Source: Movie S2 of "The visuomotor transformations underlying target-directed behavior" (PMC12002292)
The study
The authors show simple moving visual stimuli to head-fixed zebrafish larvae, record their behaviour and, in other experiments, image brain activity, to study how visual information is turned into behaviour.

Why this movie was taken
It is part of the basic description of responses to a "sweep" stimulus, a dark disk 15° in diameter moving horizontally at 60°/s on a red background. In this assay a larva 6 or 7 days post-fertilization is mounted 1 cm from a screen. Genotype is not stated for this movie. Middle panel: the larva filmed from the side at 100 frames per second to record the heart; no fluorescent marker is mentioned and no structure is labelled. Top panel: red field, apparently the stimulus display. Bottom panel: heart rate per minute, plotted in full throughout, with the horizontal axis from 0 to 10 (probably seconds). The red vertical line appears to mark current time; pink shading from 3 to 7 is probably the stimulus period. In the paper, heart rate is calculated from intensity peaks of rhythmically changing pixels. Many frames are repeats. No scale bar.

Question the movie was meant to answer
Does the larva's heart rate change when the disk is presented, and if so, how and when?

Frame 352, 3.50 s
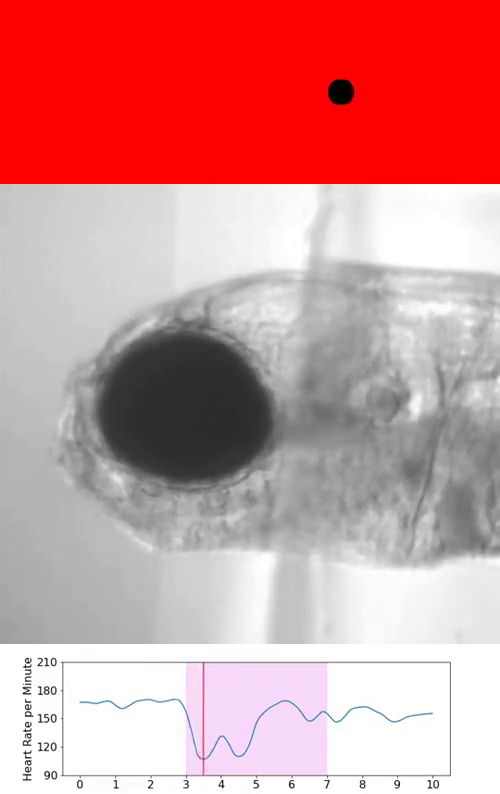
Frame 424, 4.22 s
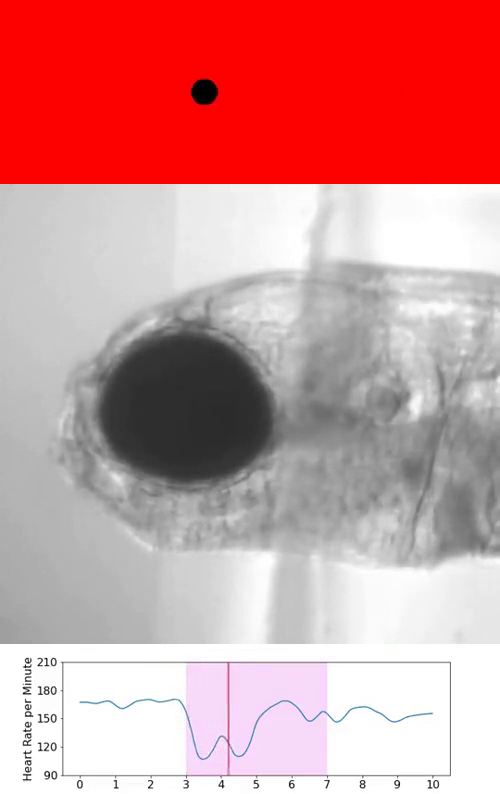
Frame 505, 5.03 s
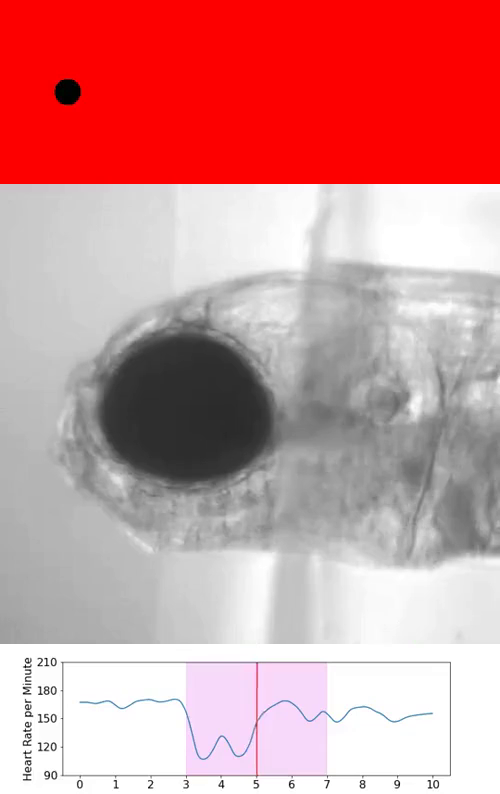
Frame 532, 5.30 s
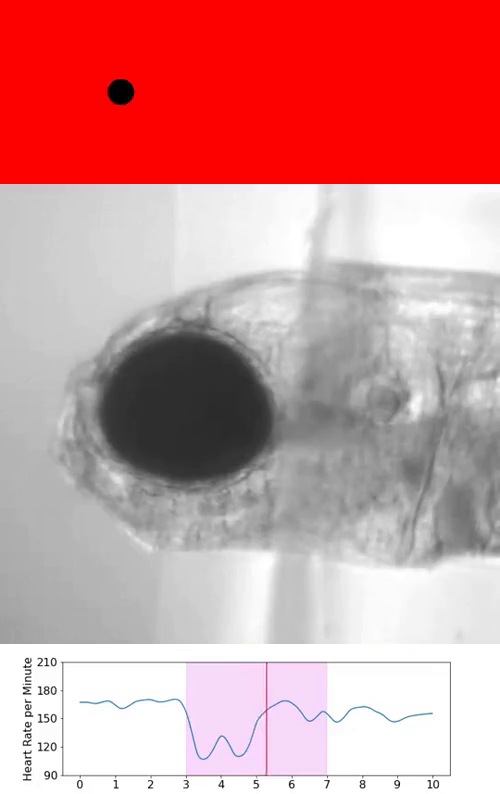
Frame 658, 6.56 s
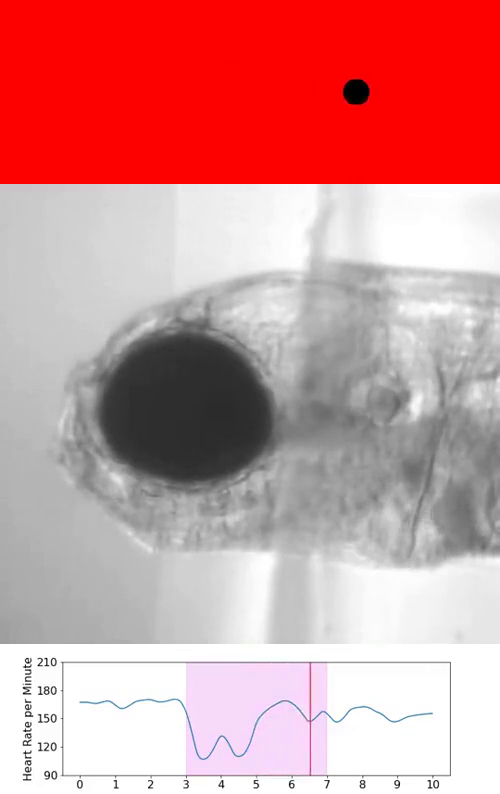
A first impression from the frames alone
The second pause follows the disk's midline crossing, and a weaker long interval follows the return crossing. Seen: the disk is at the centre of the display at about 3.99 s, and the beat at 4.03 s is followed by a 0.58 s interval. It is central again at about 6.00 s, and the interval from 6.12 to 6.53 s is mildly long (0.41 s). The first pause follows disk onset at 2.99 s, and the reversal at 4.99 s is followed by no pause. Established: each larval retina projects almost entirely to the opposite tectum, so a midline crossing can hand the stimulus to the other eye and tectum. Inference: the two pauses could be two sensory events, onset for one eye and then entry into the other eye's field, rather than one response that rebounds. Both large pauses delay the beat due about 0.35-0.4 s after their event. My notes said no new onset explained the second pause and did not consider this. This is one trial, the screen's position relative to the body axis is not given, and later dips without a disk make the 6.5 s match weak.

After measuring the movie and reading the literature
Fish heart pauses twice; midline cause unproven
In one filmed trial, a young fish's heart paused when a dark disk appeared and again just after the disk passed straight ahead, but that single pairing cannot show that reaching the other eye caused the second pause.

The test this idea needs, many trials aligned to the disk's midline crossing with crossing time varied, could not be run. What follows rests on one trial of one larva, in which one of two crossings is followed by a large pause.

A larva facing a sweeping dark disk slows its heart, and here the slowing contains two clear pauses. I re-timed the beats from heart pixels in two ways. Before the disk, intervals are 0.36 s, varying by 0.01 s. The disk appears at 3.00 s and the next interval is 0.60 s, then 0.44 s, a second pause of 0.58-0.60 s, about 0.41 s, then baseline. Kymographs show no extra contraction during either pause. The disk is central at 3.997 and 6.002 s, and the second pause starts with the beat at 4.10 s. That much is seen.

The cause is untested. Handover to the other eye is anatomically possible: azimuth 0 is the fish's midline, and retinotectal projections are contralateral with negligible binocular overlap (PMC6884480). Against it, the return crossing is followed by 0.40-0.42 s, an interval also seen with no disk at 8.50-8.92 s; a random later time meets one as long 31% of the time. A random time during the sweep precedes the big pause at the right delay 17% of the time.

My preferred reading is a single slowing of about 2 s with uneven beats, about 50%. All four intervals between 3.06 and 5.10 s were long. Yet this also fits two pauses with partial recovery after each, so it does not decide the matter, and the second pause is as deep as the first.

The paper's averages do not decide it either. Fig 1C has one main trough 0.8 s after onset, a notch near 11.1 s and a dip near 13.05 s. Other backgrounds show small second minima at about 10.45 s and 10.8 s, after the crossing but inconsistent and about as small as the shading. A 5 deg/s disk, which probably does not reach the midline in the scored window, still slows the heart; this shows crossing is unnecessary for bradycardia, not that it adds no second pause. The standard stimulus always crosses 1 s after onset, so handover and a fixed-delay rebound cannot be separated.

None of the three other movies has a heart trace. The authors plot both dips in this movie; the text I read does not discuss them, and searches found no crossing-locked cardiac response. The nearest known result is the source paper; only the beat timing against disk position is added.

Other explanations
1. Eye-to-eye handover at the midline (first reader), about 15%. Counted: 1 of 2 crossings fits.
For: the beat due at about 4.46 s is delayed, 0.46 s after the crossing; the first delayed beat was due 0.42 s after onset. The larva faces the screen with azimuth 0 at its midline. Retinotectal projections are contralateral and binocular overlap negligible unless eyes converge (PMC6884480). Small second minima in averages lie near 10.45 s (green), 10.8 s (UV) and 11.1 s (red), all within about 1.1 s after the 10.0 s crossing (by eye); red also dips near 13.05 s, about 1.05 s after the second crossing but at disk offset.
Against: the return crossing shows nothing above background; the minima disagree in time and are about the size of the shading; red is rising at 10.5 s. The 7.5 degree leading edge reaches the midline about 0.13 s before the centre, making the second delay nearer 0.6 s (inference). A 5 deg/s disk also slows the heart (about -2.8% against -3.5% at 60 deg/s, by eye) and would not reach the midline in the 3 s window if it starts at +/-60 degrees (not stated for that test). That shows crossing is unnecessary for bradycardia; it does not test the second pause.
2. Entry into the frontal field rather than a change of eye: about 10%; same timing and weaknesses.
3. Rebound or baroreflex oscillation after the first pause: about 15%. Fits the alternation. Fig S1F (1 s stimulus) shows one dip and recovery by about 2 s, which leans against a fixed rebound, but it is an average with bright disks and an unstated path.
4. An independent second episode at an arbitrary time: about 10%. A random time in 3.6-7 s precedes the big pause at the right delay 17% of the time.
5. Measurement artefact: under 1%.

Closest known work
Nearest: PMC12002292 (source; opened). Same assay and onset bradycardia; this movie's graph already shows both dips. Left as new: only the beat-by-beat timing against disk position, from one trial.
PMC12088435 (commentary; opened): restates sweep-evoked bradycardia; no second pause in what was read.
PMC6884480 (passages): spot swept across the frontal field; contralateral retinotectal projections and intertectal neurons responding to the contralateral hemifield. Same kind of motion and handover anatomy; hunting, no heart data in the passages read.
PMC7550190 (passages): tectal map of peripheral versus central field; no heart data in the passages read.
PMC5605521 (passages): 17-25 dpf larvae, bradycardia to a learned light-off cue and arousal bradycardia to the first cue; older fish, no moving object.
Not opened, search result only: PMC4923232 (rat fear bradycardia is parasympathetic); PMC13200724 (vagal control in embryonic killifish).

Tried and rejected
Filter ringing or missed peaks: rejected by unfiltered traces and kymographs, although one detector in a check missed a beat.
Atrium beating on while the ventricle drops a beat: a small bump in the filtered rear-heart trace near 3.5 and 4.55 s suggested it; kymographs show no matching contraction.
Movement: eye and jaw regions show no large jump at the pauses, but a modest peak near 3.5 s; the largest motion is near 0.2 and 8.6 s.
Chance: 17% for one match; 30% for a match (times 3.6-5 s) plus a mild interval 2 s later; 31% for a mild interval alone.
A check returned no output and was replaced by a check. Searches found no crossing-locked or second-eye cardiac response, and cover only titles and abstracts.

